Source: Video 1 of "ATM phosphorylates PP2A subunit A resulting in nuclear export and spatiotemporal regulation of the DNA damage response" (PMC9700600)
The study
The authors ask how the kinase ATM acts on PR65, the scaffold subunit A of the phosphatase PP2A, in the DNA damage response, by comparing wild-type PR65 with versions altered at serine 401.

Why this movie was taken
PR65 is abundant, so ordinary fusions give too much background to follow one pool. HEK293 cells were transfected with PR65 (probably wild type) fused to photoactivatable mCherry, which fluoresces red only after 405 nm light. 48 h later, a 4 µm × 4 µm region inside the nucleus (white square) was hit with a 405 nm laser, which both photoactivates the tag and damages DNA. Red is the mCherry channel; grey is transmitted light. Single panel, live confocal imaging, 63×, followed for up to 300 s; no clock or scale bar, exact frame interval not stated.

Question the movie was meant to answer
Where in the cell is the red PR65 signal after laser activation in the nucleus, and does its distribution change over time?

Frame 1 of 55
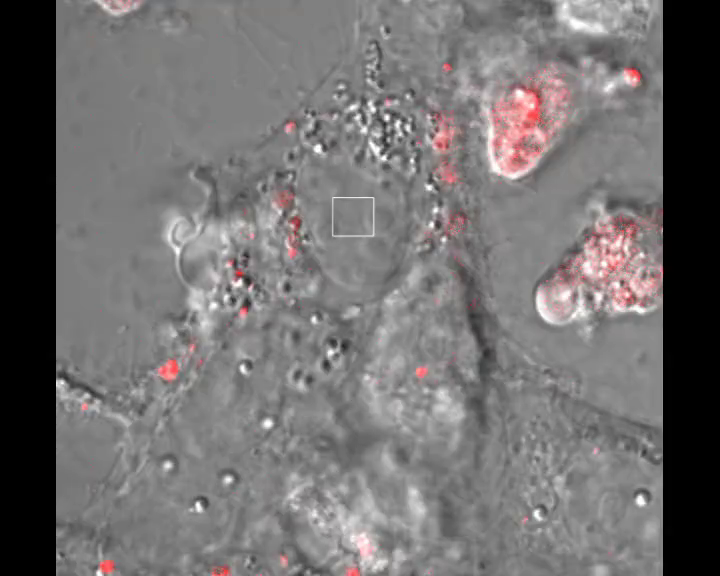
The targeted cell is a flattened HEK293 cell in interphase. Its smooth, oval nucleus is enclosed by an intact-looking envelope and crowded by refractile cytoplasmic granules, probably lysosomes and lipid droplets. PR65 is the scaffold of PP2A: its HEAT repeats hold the catalytic subunit and one of many B subunits, which direct the phosphatase to its substrates. PP2A works in both nucleus and cytoplasm and, in other studies, counteracts ATM signalling, while ATM is switched on by DNA double-strand breaks.

The 405 nm pulse will damage chromatin inside the square and, in the same stroke, make the nuclear PR65 there visible. That pool could stay at the damage, spread through the nucleoplasm, or leave. Fused to mCherry, PR65 is roughly 90 kDa, too large to pass nuclear pores quickly by diffusion, so rapid exit would suggest carrier-mediated export.

The nucleus appears to be still in its pre-activation state: it has no detectable mCherry-channel signal, inside the square or outside it. The puncta beside the nucleus therefore predate activation and are probably autofluorescent lysosomes or debris. The rounded, blebbed neighbours, which look dying, also glow without being targeted. Neither should be read as released PR65; only signal added from here on is informative.

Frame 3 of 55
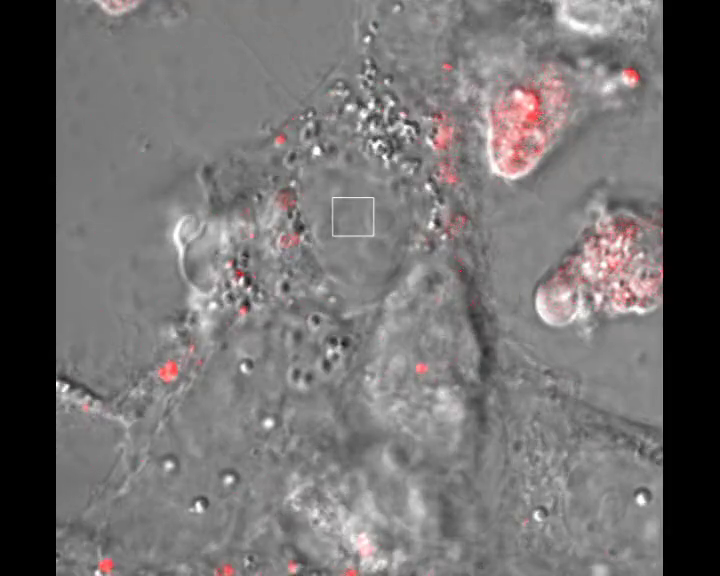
The nucleus still shows no mCherry signal, in the square or around it, so PR65 there remains dark. Either the 405 nm pulse has not yet been delivered, or it has not produced a detectable pool. This interval therefore serves as a baseline and says nothing yet about where PR65 goes.

The cytoplasm, by contrast, is active. The refractile granules above the nucleus rearrange, and several glowing puncta move with the organelles: one shifts along the cell margin, while the stack beside the nuclear envelope regroups into a more compact patch. Such reshuffling fits lysosomes or late endosomes, probably carried by microtubule motors, and makes loose debris less likely for these particular spots. The thin membrane fold at the cell's edge also changes shape, consistent with a living, actin-driven cortex.

The rounded, glowing neighbours hardly change internally, as expected if they are dead or dying. Because puncta already move without nuclear activation, their later movement alone would not show PR65 export; a new diffuse cytoplasmic signal would be more informative.

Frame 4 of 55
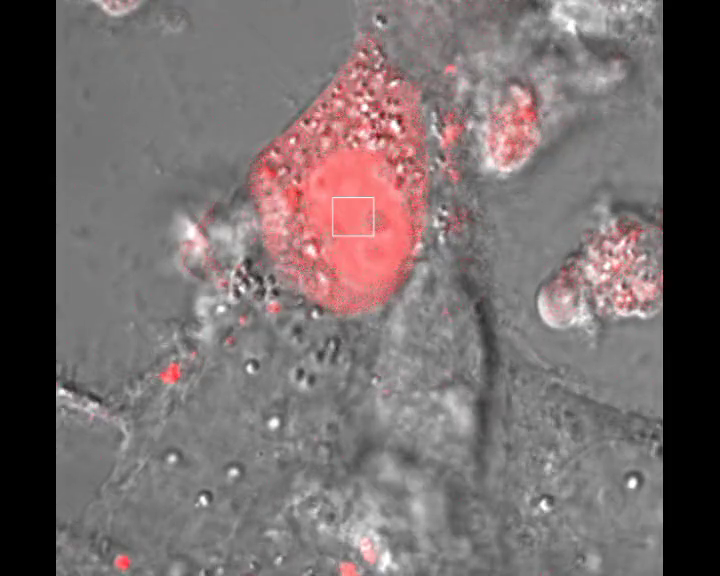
The 405 nm pulse has now converted a pool of PR65-mCherry, and that pool already fills the nucleus well beyond the square. Much of the nuclear PR65 is therefore probably mobile, spreading through the nucleoplasm rather than being held at damaged chromatin. No focus stands out in the square, although the flat, near-saturated nuclear signal could hide one. Small dimmer patches, including one at the square's edge where transmitted light showed a round body, are probably nucleoli that partly exclude PR65.

Weaker diffuse signal also fills the cytoplasm between the granules. It could be exported PR65, but the laser cone also crosses cytoplasm above and below the nucleus and could have activated PR65 there directly. Organelles and the dying neighbour have changed noticeably, so the gap may be long, and the speed of spread cannot be read.

Most adjoining cells stay dark, but two structures touching or next to this cell gain faint signal: the ruffled fold and the neighbour at the tapered end. They may share its cytoplasm or have been activated by stray light. The labelled outline places the lower granule cluster and the right-hand puncta outside this cell.

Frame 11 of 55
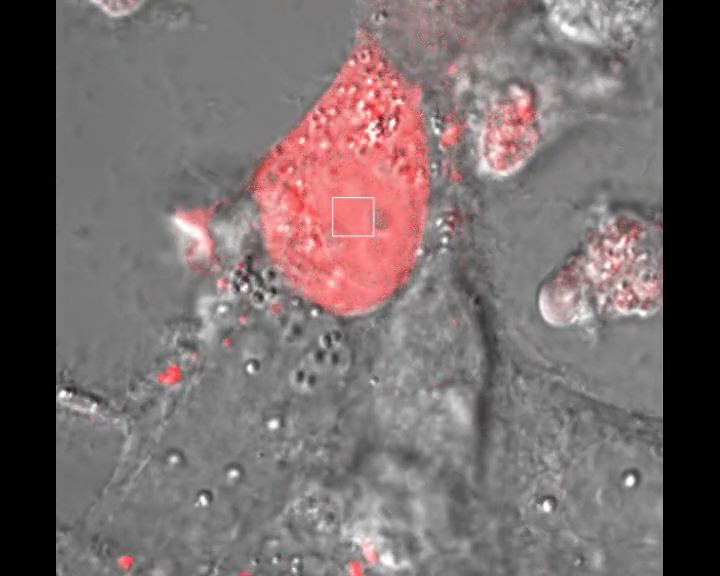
Photoactivated PR65 is now redistributing from nucleus to cytoplasm. The cytoplasm brightens steadily between its granules while the nucleus dims slightly, until the nuclear border almost disappears. Bleaching could dim the nucleus but could not brighten the cytoplasm, so net export is the likeliest explanation. This weakens my earlier alternative that the cytoplasmic signal came only from direct activation by the laser cone, although later 405 nm pulses or spread from another focal plane could still contribute. A protein this large would probably need carrier-mediated export, but these frames identify neither the carrier nor a role for ATM.

The square holds no PR65 focus, so there is no visible sign of stable retention at damage. The body at its edge still excludes PR65, consistent with a nucleolus. Granules above the nucleus keep regrouping, so the cell remains active.

The ruffled fold beside the cell now carries about twice its earlier signal and sends a thin, faint strand toward the cell margin. The neighbour at the tapered end has also brightened about twofold. Both gains accompany the rise in this cell's cytoplasm, as expected if they share it, but neither connection is resolved.

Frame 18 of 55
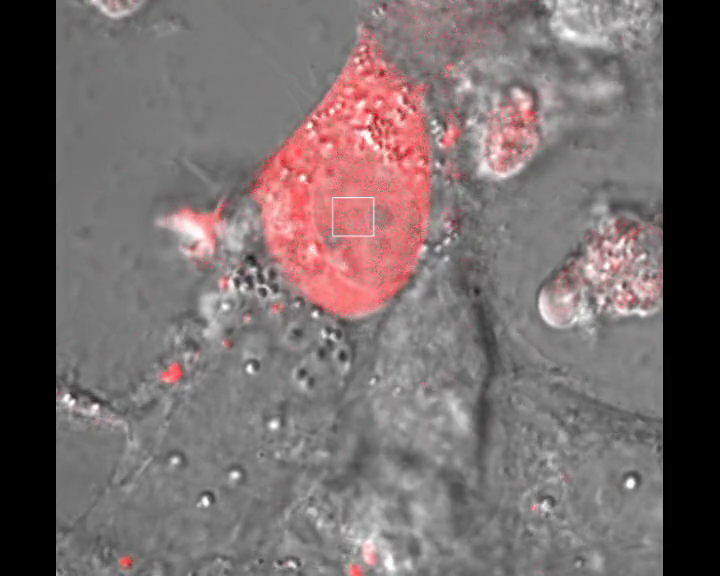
The nucleus keeps losing photoactivated PR65 and has crossed a threshold: it is now dimmer than the cytoplasm around it, reappearing as a paler oval while the cytoplasm holds or gains signal. Passive leakage through pores would slow as the two sides approached equal concentration. A reversed gradient therefore favours active export, perhaps helped by cytoplasmic binding partners, although chromatin taking up nuclear volume and near-saturated display could exaggerate or distort the difference. Bleaching may add to the nuclear loss, but would have to spare the cytoplasm to explain the reversal alone.

The decline is gradual and about equal inside and outside the square, as expected if PR65 mixes quickly through the nucleoplasm and crossing the envelope is the slow step. Damaged chromatin still shows no visible PR65 retention. The nucleolus-like patches remain darkest.

The ruffled fold extends outward, and the labelled strand thickens where it leaves the fold. Between its tip and the cell margin the signal stays very faint, so the fold may share this cell's cytoplasmic PR65, but continuity is not shown.

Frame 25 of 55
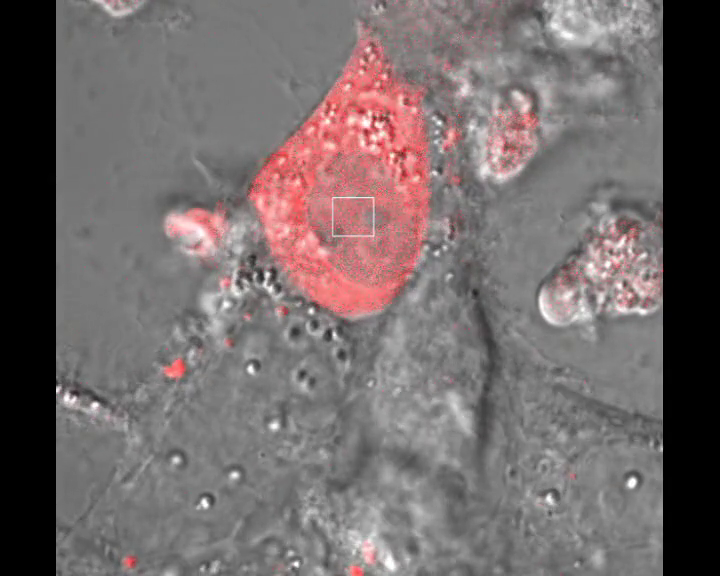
The nucleus keeps losing photoactivated PR65 even though it already holds less than the cytoplasm. It grows steadily paler until it stands out as a sharply bounded oval, losing nearly a quarter of its signal while the surrounding cytoplasm loses only about 5%. Loss that deepens an existing gradient strengthens the case for export outpacing import, or for cytoplasmic partners trapping PR65, over simple leakage. The crisp border also suggests the envelope is still a working barrier. Bleaching may contribute, and the near-saturated cytoplasm could hide some of its own bleaching.

The square fades along with the rest of the nucleoplasm. With nuclear signal now well below saturation, a bright focus could no longer hide there, so strong PR65 retention at damage looks unlikely, though a small bound fraction remains possible. Nucleolar exclusion is less distinct because the nucleoplasm itself has dimmed.

The cell margin facing the ruffled fold sharpens into a point, advancing by roughly half a micrometre, probably through actin. The fold curls back and its labelled strand shortens to a stub, with the gap to the cell still nearly dark, so a cytoplasmic connection remains unproven.

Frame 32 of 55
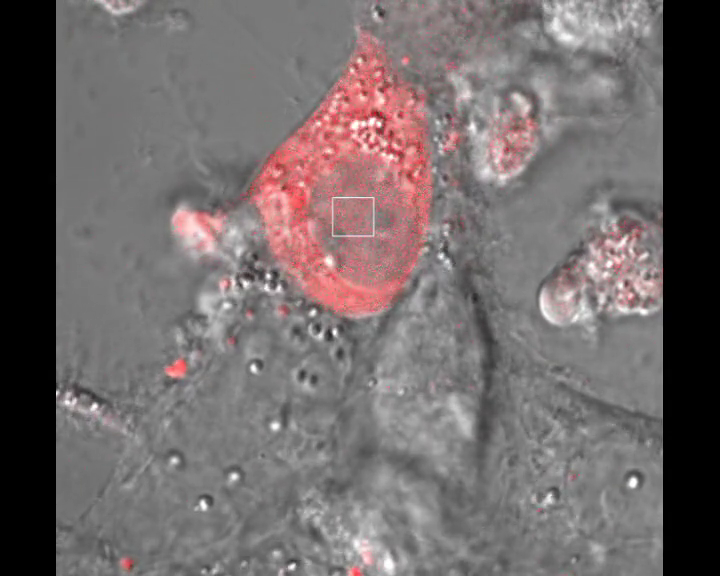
Photoactivated PR65 is still moving out of balance toward the cytoplasm. The nucleus loses almost a third of its remaining signal, while the cytoplasm, now fading more clearly, loses only about a tenth. The nuclear signal consequently falls from about 70% of the cytoplasmic level to about 55%. Bleaching from repeated imaging probably lowers both compartments, with a small focus drift or thinning of the cell also possible. Bleaching at a similar fractional rate everywhere would not change their ratio, however. Continued net export, or cytoplasmic trapping of PR65, would drain the nucleus while partly replacing what the cytoplasm loses. Residual display saturation in the cytoplasm may hide a little of its fading.

The square still matches the surrounding nucleoplasm, with no sign of PR65 retained at damage. A brighter patch beside the nucleus lies near the puncta seen before activation, so it is probably autofluorescent lysosomes rather than PR65 gathering there.

Granules keep regrouping, and the cell's pointed margin now appears to reach the rounding fold through a thin labelled strand, making a connection more plausible.

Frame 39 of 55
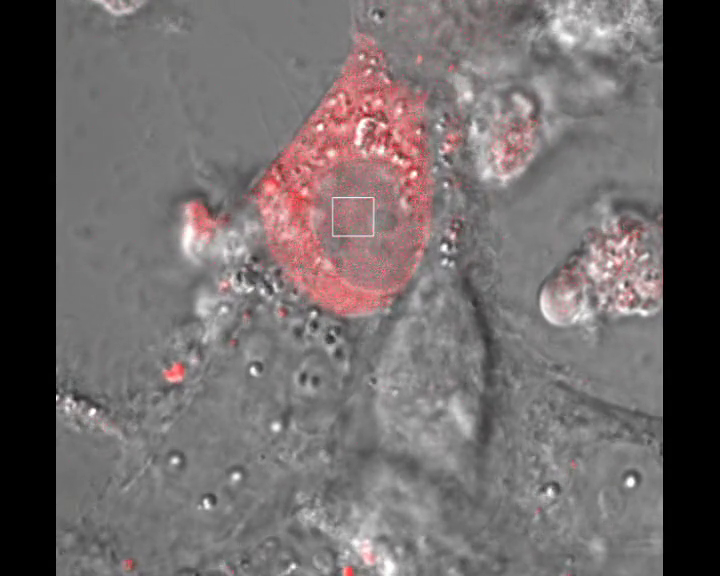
Photoactivated PR65 becomes still more cytoplasm-rich. The nucleus loses about 30% of its remaining signal, nearly twice the fractional loss of the cytoplasm, even though the small absolute change in an already pale nucleus is easy to miss. The nuclear signal falls from about 55% to about 46% of the cytoplasmic level. Bleaching probably accounts for much of the fading in both compartments, but a shared bleaching rate would leave that ratio unchanged. Net export therefore probably continues, with incoming PR65 partly offsetting cytoplasmic bleaching. PR65 may also return to the nucleus, but more slowly than it leaves.

The square shows no discrete focus, so stable PR65 retention at damage still finds no support. A nucleolus-like patch beside the square stays darker than its surroundings.

The patch beside the nucleus fades less than the diffuse cytoplasm and a second spot brightens at the nearby margin, which fits lysosomal autofluorescence better than a PR65 pool. The granules above the nucleus gather into a tight, ring-like cluster and the fold contracts and changes shape, so organelle transport and the cortex remain active.

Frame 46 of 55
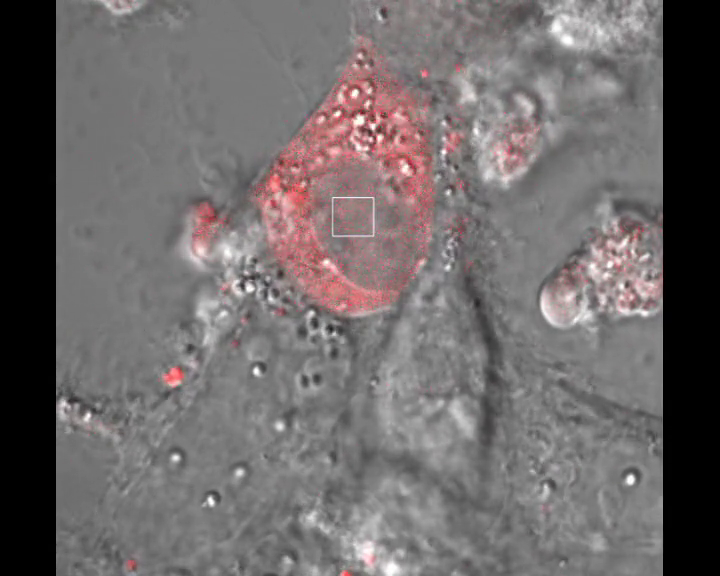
Photoactivated PR65 grows more unequally distributed across the envelope while the total visible pool shrinks. The nucleus again loses nearly a third of its signal and the cytoplasm about a fifth, so the nuclear level drops to roughly 40% of the cytoplasmic one. The absolute difference narrows because both pools are fading, but the relative difference widens, which argues against net re-import. Bleaching probably explains most of the overall loss, and slow continuing net export explains why the nucleus falls faster.

The square shows no discrete late PR65 focus at damage. Slight unevenness there is no greater than elsewhere in the nucleoplasm, and a weakly bound fraction near the noise level cannot be excluded.

The patch beside the nucleus and the spot at the margin stand out more as the diffuse signal declines, again fitting lysosomal autofluorescence, although mCherry-tagged protein held in lysosomes could look similar. The ring-like granule cluster breaks up and regroups, while larger granules move toward the cell's tapered end, so organelle transport evidently continues after the laser exposure.

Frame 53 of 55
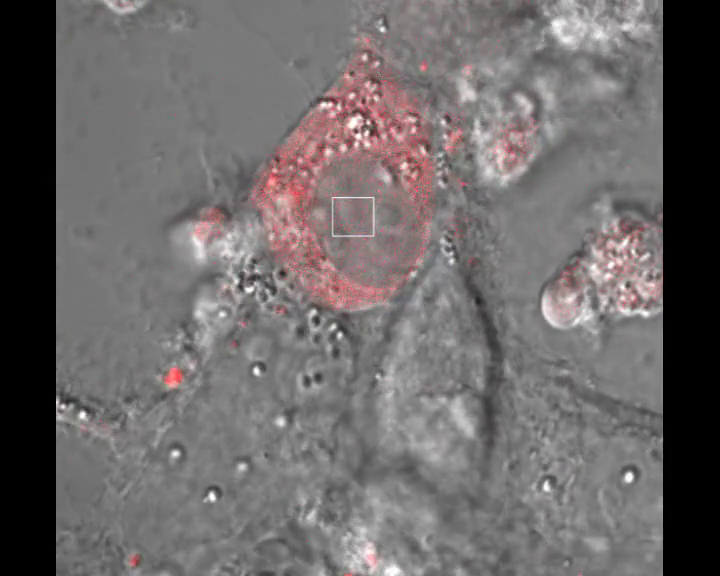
Photoactivated PR65 stays cytoplasm-rich as the visible pool fades further. The nucleus still loses about a third of its remaining signal and the cytoplasm about a fifth to a quarter, so the ratio falls only a little more, to about 35%. This fits bleaching plus weak residual net export, though at these low levels the export part is less certain; net re-import is not supported. The dying neighbour and the isolated punctum outside the cell keep most of their signal over this interval, which argues against a general drop in detection and fits bleaching of mCherry.

The square contains no distinct PR65 focus, so there is no convincing late build-up at damage. The nucleolus-like body beside the square is clearer in transmitted light, and the nuclear border remains sharp, suggesting that the envelope is intact.

The spots beside the nucleus and at the margin wax and wane, then form a looser group that still stands out from the fading cytoplasm. Moving lysosomes passing through focus remain likely. The refractile granules regroup into a compact cluster above the nucleus, showing continued organelle transport. The outer fold dims faster than the cytoplasm while changing shape, so its fading alone does not show shared PR65.

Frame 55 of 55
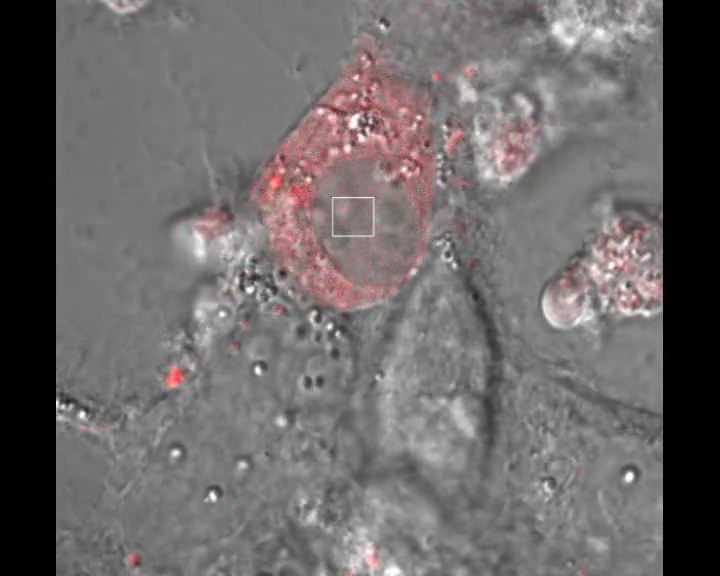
Photoactivated PR65 ends the movie cytoplasm-rich and nucleus-poor, with the nucleus at about a third of the cytoplasmic level. Both compartments change too little over these last frames to separate bleaching from transport. A faint pale spot inside the square is also visible in transmitted light and does not exceed the noise in the mCherry channel, so it is not convincing PR65 recruitment to damage.

The cell remains active: the refractile cluster above the nucleus rearranges, and another group of granules moves against or over the nuclear edge. The spot at the cell margin tightens and brightens while diffuse PR65 fades, consistent with a moving lysosome.

Across the movie, the early cytoplasmic gain, the reversed gradient and the persistently faster nuclear loss support net nuclear export of PR65, with cytoplasmic binding perhaps helping to hold it there. The companion cell inferred to carry S401A fades in place and stays nuclear, while the S401D cell is already cytoplasm-rich when first labelled, so serine 401 probably influences this distribution. Whether DNA damage or ATM drives it cannot be told here, because activation and damage came from the same pulse; undamaged and ATM-inhibited cells, and more cells of each mutant, are needed.

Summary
PR65 is the scaffold that assembles PP2A's catalytic and B subunits, so moving it could change where the phosphatase acts. Photoactivation makes one pool visible. No clock is shown; an even spread over 300 s would give about 5.5 s per frame, but the companion movies run to 81 and 103 frames, so if the cadence is shared the interval is nearer 3 s.

In frames 1–3 the nucleus is dark. By frame 4 PR65-mCherry fills it far beyond the square, so most of the visible pool is mobile, with weaker signal in the cytoplasm. By frame 11 the cytoplasm has gained about a third and nearly matches the nucleus; the two are equal near frame 15, and by frame 25 the nucleus is a pale, sharply bounded oval. Net export, with possible cytoplasmic binding, explains this better than leakage alone. The cytoplasm also fades from about frame 25, probably by bleaching, but the nucleus keeps losing about 5% per frame against about 3% for the cytoplasm. The nuclear level therefore falls from about 70% of the cytoplasmic one (frame 25) to 55% (frame 32) and about a third (frame 55), with the ratio flattening late. Over frames 32–55 the whole cell fades at about 3.5% per frame, close to the 3.7% in the companion cell that keeps its PR65 nuclear. Bleaching therefore probably explains the total loss, and continuing net export the difference between compartments. The nuclear boundary stays sharp and organelles keep moving, so the cell looks viable throughout.

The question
Activated PR65 first appears mainly throughout the nucleus (frame 4), shifts toward the cytoplasm (frames 11–25), and becomes increasingly cytoplasm-rich, ever more slowly, to the end (frames 32–55). No convincing focus forms in the square, although near-saturation could hide an early one.

The movie answers where PR65 is, and that its distribution changes, clearly for this one cell. It answers the mechanism only partly: the cytoplasmic gain, reversed gradient and faster nuclear loss support net export, but some cytoplasmic PR65 may have been activated directly, and display saturation hides part of the early nuclear signal. The companion movies add one cell each. The cell inferred to be S401A bleaches in place with almost no cytoplasmic gain; the S401D cell is cytoplasm-rich from its first labelled frame. This points to serine 401, but direct activation differs between cells, and there is no undamaged or ATM-inhibited control.

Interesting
First, the ruffled fold beside the cell is faintly labelled from frame 4, more than triples its signal by about frame 22, then dims. It may be a protrusion receiving cytoplasmic PR65, or a separate fragment activated by stray light; a strand seems to bridge the gap only around frames 32–33. Confidence is moderate; a membrane dye and z-stacks, then bleaching the fold and watching for recovery, would test continuity.

Second, the neighbour touching the tapered end gains faint speckled signal at frame 4, roughly doubles by about frame 10 and then fades, while other neighbours stay dark. A rise accompanying the target cell's cytoplasmic gain could mean a residual cytoplasmic bridge between sister cells, but overlap or out-of-focus light from the target cell is as likely. Confidence is low; midbody staining and activation farther from the contact would help.

Third, the granules coarsen, and larger round vesicles lie toward the tapered end by frame 46. Light stress may be enlarging endosomes or lysosomes, or they may simply have moved into focus. Confidence is low; LysoTracker or LAMP1 imaging with and without the 405 nm pulse would test it.

